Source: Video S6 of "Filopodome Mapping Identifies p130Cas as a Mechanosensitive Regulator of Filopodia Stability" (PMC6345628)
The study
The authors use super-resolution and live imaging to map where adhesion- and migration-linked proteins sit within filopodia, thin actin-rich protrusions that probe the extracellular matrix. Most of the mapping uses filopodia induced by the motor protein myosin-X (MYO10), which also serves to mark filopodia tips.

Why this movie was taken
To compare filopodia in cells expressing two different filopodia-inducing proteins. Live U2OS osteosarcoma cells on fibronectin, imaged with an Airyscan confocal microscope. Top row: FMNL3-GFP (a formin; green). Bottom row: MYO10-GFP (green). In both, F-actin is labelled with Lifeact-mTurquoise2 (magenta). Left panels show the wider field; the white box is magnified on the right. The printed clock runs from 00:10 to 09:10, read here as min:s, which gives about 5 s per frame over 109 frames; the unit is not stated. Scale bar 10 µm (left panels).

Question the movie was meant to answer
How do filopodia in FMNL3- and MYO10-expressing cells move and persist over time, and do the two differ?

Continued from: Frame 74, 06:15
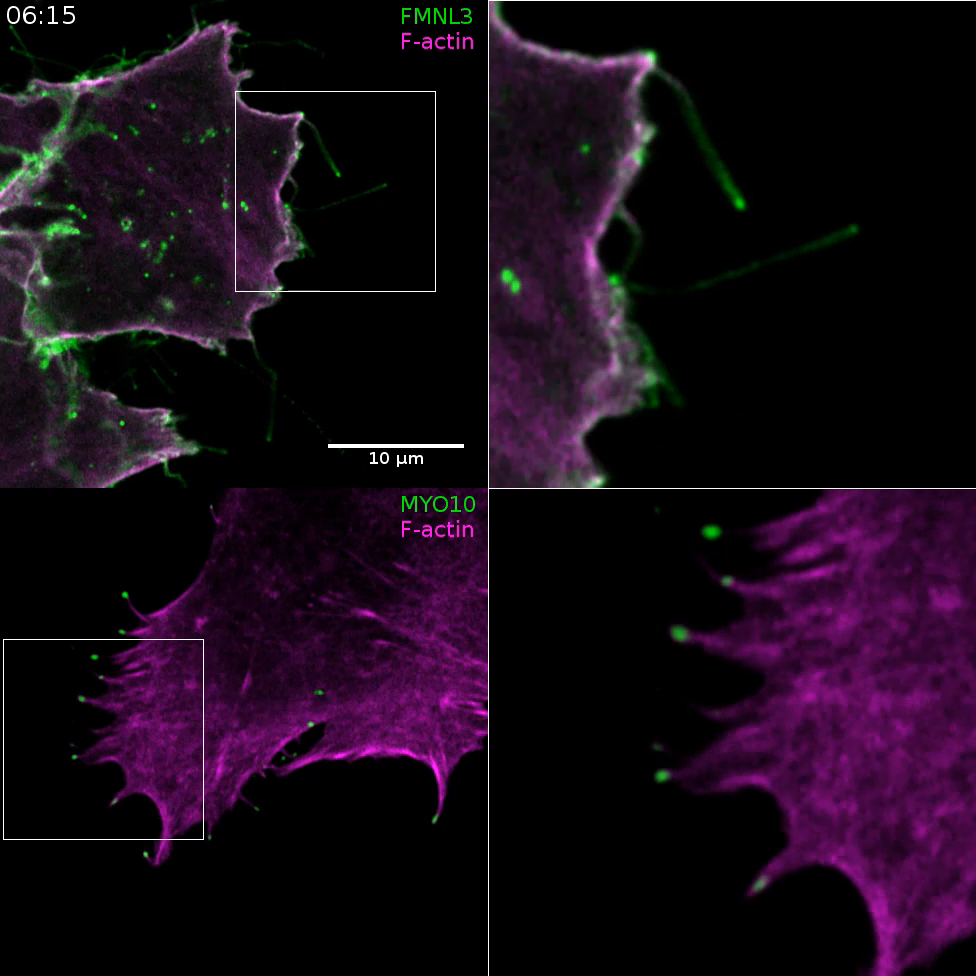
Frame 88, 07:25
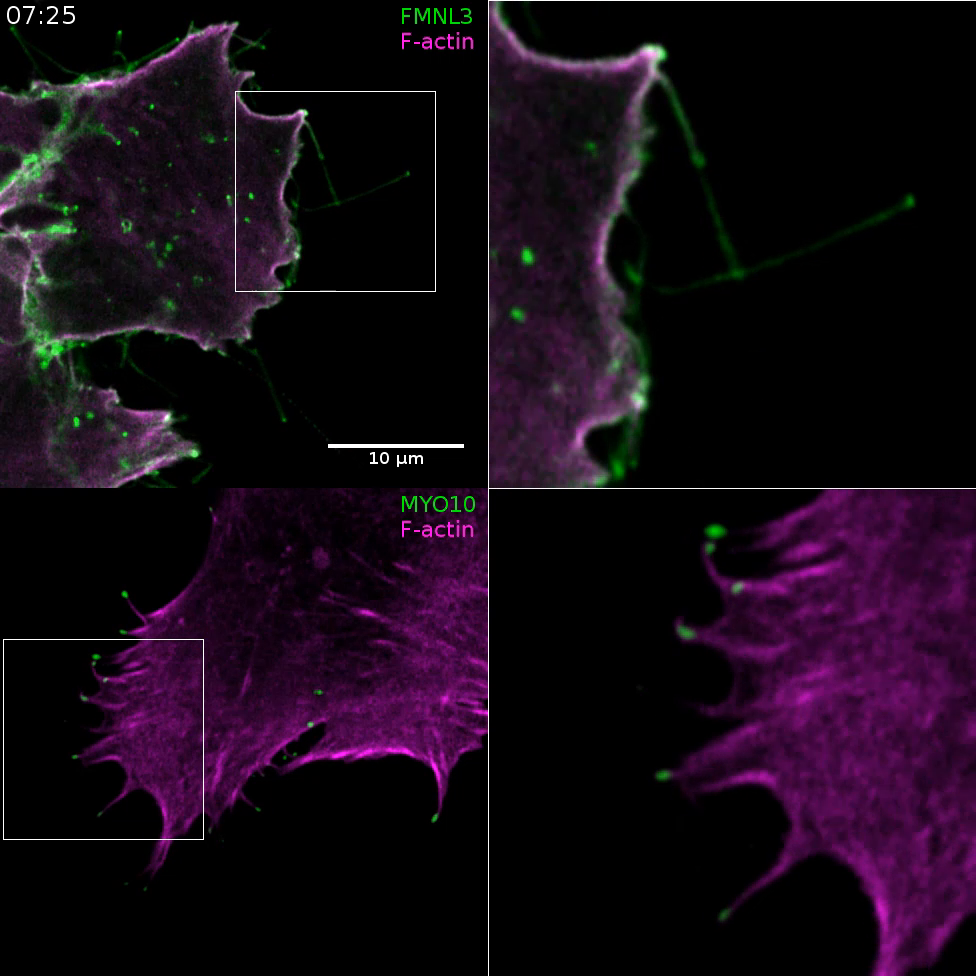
MYO10 filopodia resume growth and again separate motor pools. At the lower corner, the capped spike does seed regrowth: a MYO10 spot appears about 2 µm farther out by 06:40, slips back about 0.6 µm by 07:00, then nearly holds while actin becomes visible right up to it. The second filopodium's distal spot retreats about 1.9 µm, at roughly 0.03 µm/s, while its cap nearer the cell creeps inward only about 0.3 µm. The actin between them becomes more visible and curves toward the top filopodium, probably bending as the tip is pulled back. The top and lowest side caps still hold.

In the FMNL3 cell, the long filopodium's tip ends its pause and advances about 1.9 µm, probably through renewed tip assembly, with some straightening. The upper-corner protrusion proves to be a pair: its two tips part by 06:40, one then slides back along the other, about 2 µm by 07:25, while the longer one pivots and its visible length grows about 1.6 µm, through growth or settling into focus. So FMNL3 filopodia also withdraw along their axes. The longer tip meets the long filopodium's shaft; contact is plausible, but they may simply overlap. The lower cluster sweeps along the edge.

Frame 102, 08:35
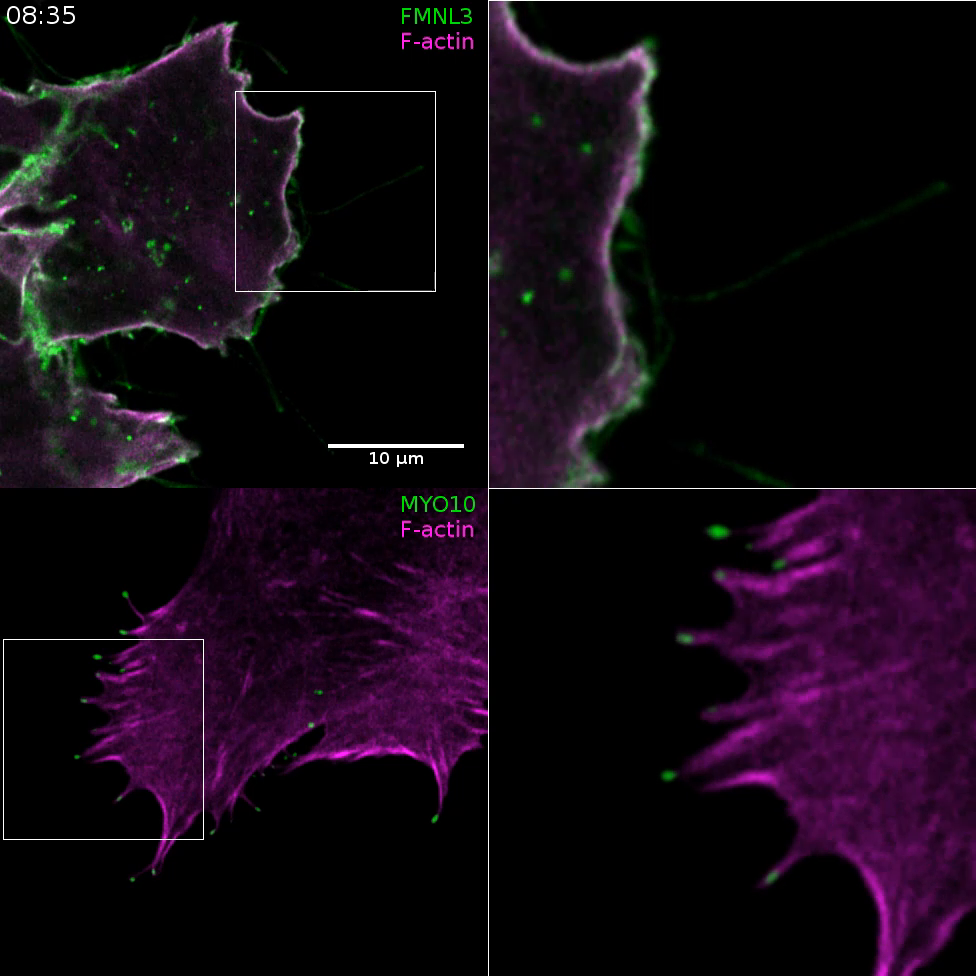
The FMNL3 filopodia keep moving laterally and drifting in and out of view. The upper-corner filopodium's tip passes just beyond the long one's shaft by 07:50, which favours crossing over a lasting bond. Its roughly 6 µm shaft then vanishes within 10 s, far faster than any withdrawal measured here, so it probably lifted out of focus. The long filopodium's tip ends about 1 µm farther out, but its shaft bows and dims. Another shaft segment without a visible root appears below by 08:25.

In the MYO10 cell, the lower-corner filopodium withdraws about 1.8 µm, mostly from 07:35 to 08:00 at roughly 0.06 µm/s, then stalls with its cap intact, as if flow and tip assembly regained balance. The second filopodium straightens and its distal cap retreats about 0.9 µm, while the inner MYO10 spot shifts to the end of a neighbouring actin bundle. I probably mistook two filopodia for one with two pools. The top and lowest side caps hold.

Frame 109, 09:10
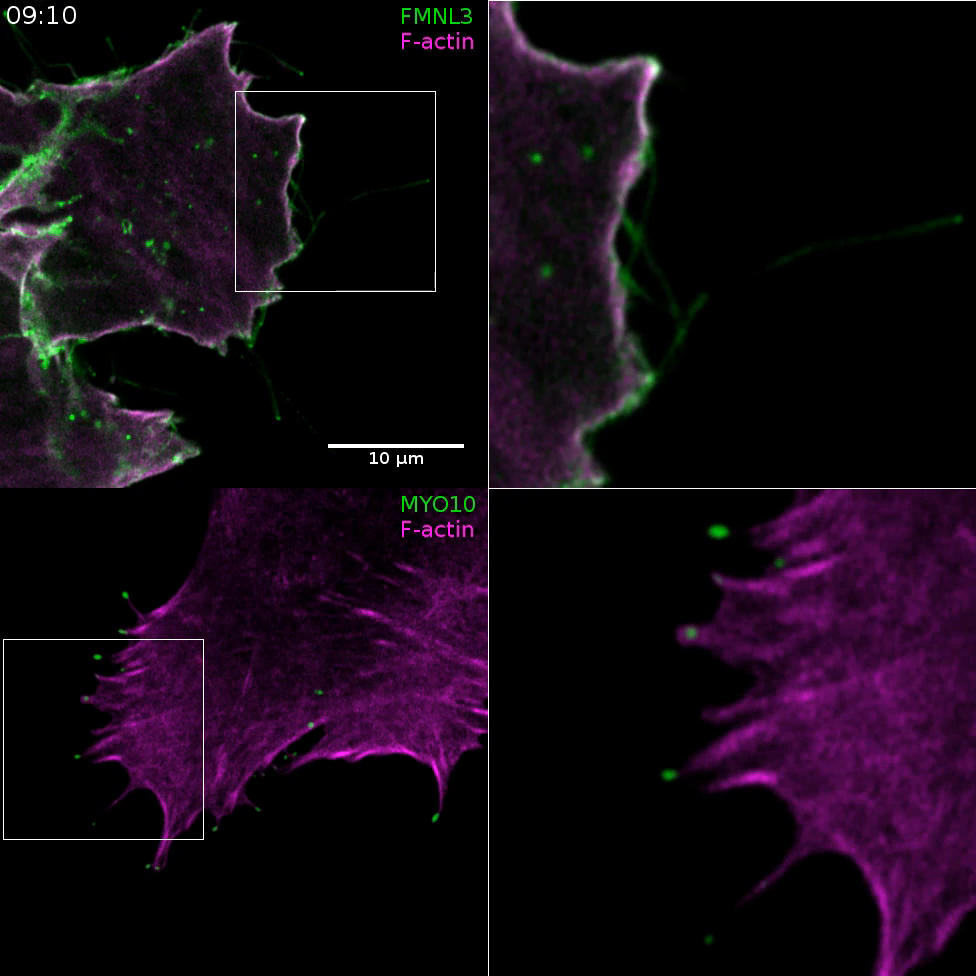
The MYO10 corner filopodium restarts once more, so its stall was only a pause. Its cap dims from about 08:40, actin then extends about 1.3 µm past its former position, and by 09:10 a separate MYO10 spot lies about 2.6 µm out. Motor has probably moved on with a thin tip, though a neighbouring filopodium could also supply that spot. The third cap draws in slightly, actin gathers into a knob around it and the lamella widens behind. The top and lowest side caps hold again.

The long FMNL3 filopodium's tip swings one way until 08:50, then almost 2 µm back in 20 s, while its inner shaft fades, probably out of focus. A roughly 3 µm filopodium becomes clear from the lower lobe, and short ones cross along the edge.

Across this movie, MYO10 filopodia mainly extend and withdraw along their axes, often restarting from a paused cap, and the top side cap persists throughout; FMNL3 filopodia pivot more and mostly hold position less reliably. Yet the long FMNL3 filopodium also lasts throughout, its tip nearly still for the first three minutes and ending almost 5 µm farther out. Stronger tip anchoring with MYO10 fits the general contrast, but with one field each and no adhesion marker, this remains inference.

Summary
Filopodia lengthen when actin assembly at the tip outpaces retrograde flow and disassembly, and integrin adhesion can hold them in place. In the MYO10 cell, the motor collects in tip caps on actin-rich shafts. The top side cap stays within about 0.5 µm throughout. The lowest side cap is steady until 01:15, fades as its filopodium extends 2.7 µm by 02:00, returns by 02:55, then holds. Their neighbours cycle between extension and withdrawal, with steady withdrawals at roughly 0.03–0.06 µm/s. The corner filopodium withdraws by 01:15, re-forms by 02:00, loses its cap by 05:05, is a spike at 06:15, extends again by 06:40, retreats until 08:00, and has a MYO10 spot farther out at 09:10.

In the FMNL3 cell, the formin marks the edge and whole shafts, with little visible F-actin in them. A fork at 00:10 proves to be two crossing filopodia by 03:05. One of them lasts the whole movie: its tip is nearly still until about 03:00 and ends almost 5 µm farther out. The upper-corner filopodium swings about 40° between 05:50 and 06:15, then vanishes within 10 s after 07:50, probably leaving focus.

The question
The movie answers this partly. MYO10 filopodia move mostly along their axes, and the top side cap persists: compare 00:10, 02:00, 04:15, 07:25 and 09:10. FMNL3 filopodia pivot, cross and disappear more, seen at 04:15, 07:25 and 09:10; a tip below the box swings more than 2 µm between 04:15 and 06:15, then stays within about 1 µm after 07:40. The contrast is not absolute. The long FMNL3 filopodium persists as long as any MYO10 cap, one of the upper-corner pair withdraws along its axis by 07:25, and a MYO10 filopodium at the far corner extends by 02:00, curls by 04:15 and has shortened by 05:05. Other work found active β1 integrin in only 23% of FMNL3 filopodia, whereas it is prominent at MYO10 tips (PMC8456781), which fits weaker anchoring. Focus loss shortens apparent FMNL3 lifetimes, and one field per condition without an adhesion marker cannot establish that here.

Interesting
1. MYO10 spots repeatedly appear 2–3 µm beyond a paused cap as the cap dims or thin actin grows past it (lowest side cap, 01:15–02:00; third cap, 01:50–02:00; corner, 08:40–09:10). Motor probably leaves the old tip with a new one; similar second extensions, about 2.4 µm long, start from integrin-containing tips in other cells (PMC5651867). The pattern is clear in this cell, the role of adhesion a guess. Actin ahead of a cap may be missed, since Lifeact dims by about 40%. A membrane marker and paxillin or talin imaged with MYO10 would test it.

2. The corner spike left by withdrawal regrows near the same site several times. A surviving bundle or adhesion could seed regrowth, though neighbouring filopodia may contribute. Confidence is moderate to low. Cutting the spike by laser would show whether it is needed.

3. The FMNL3 cell's scalloped edge (00:10) becomes smoother and more concave (07:25–09:10). Edge tension may be smoothing it between remaining attached points, as in the arcs of the MYO10 cell. The change is clear, the cause a guess. Myosin-II inhibition, with adhesion imaging and uninduced controls, would test it.

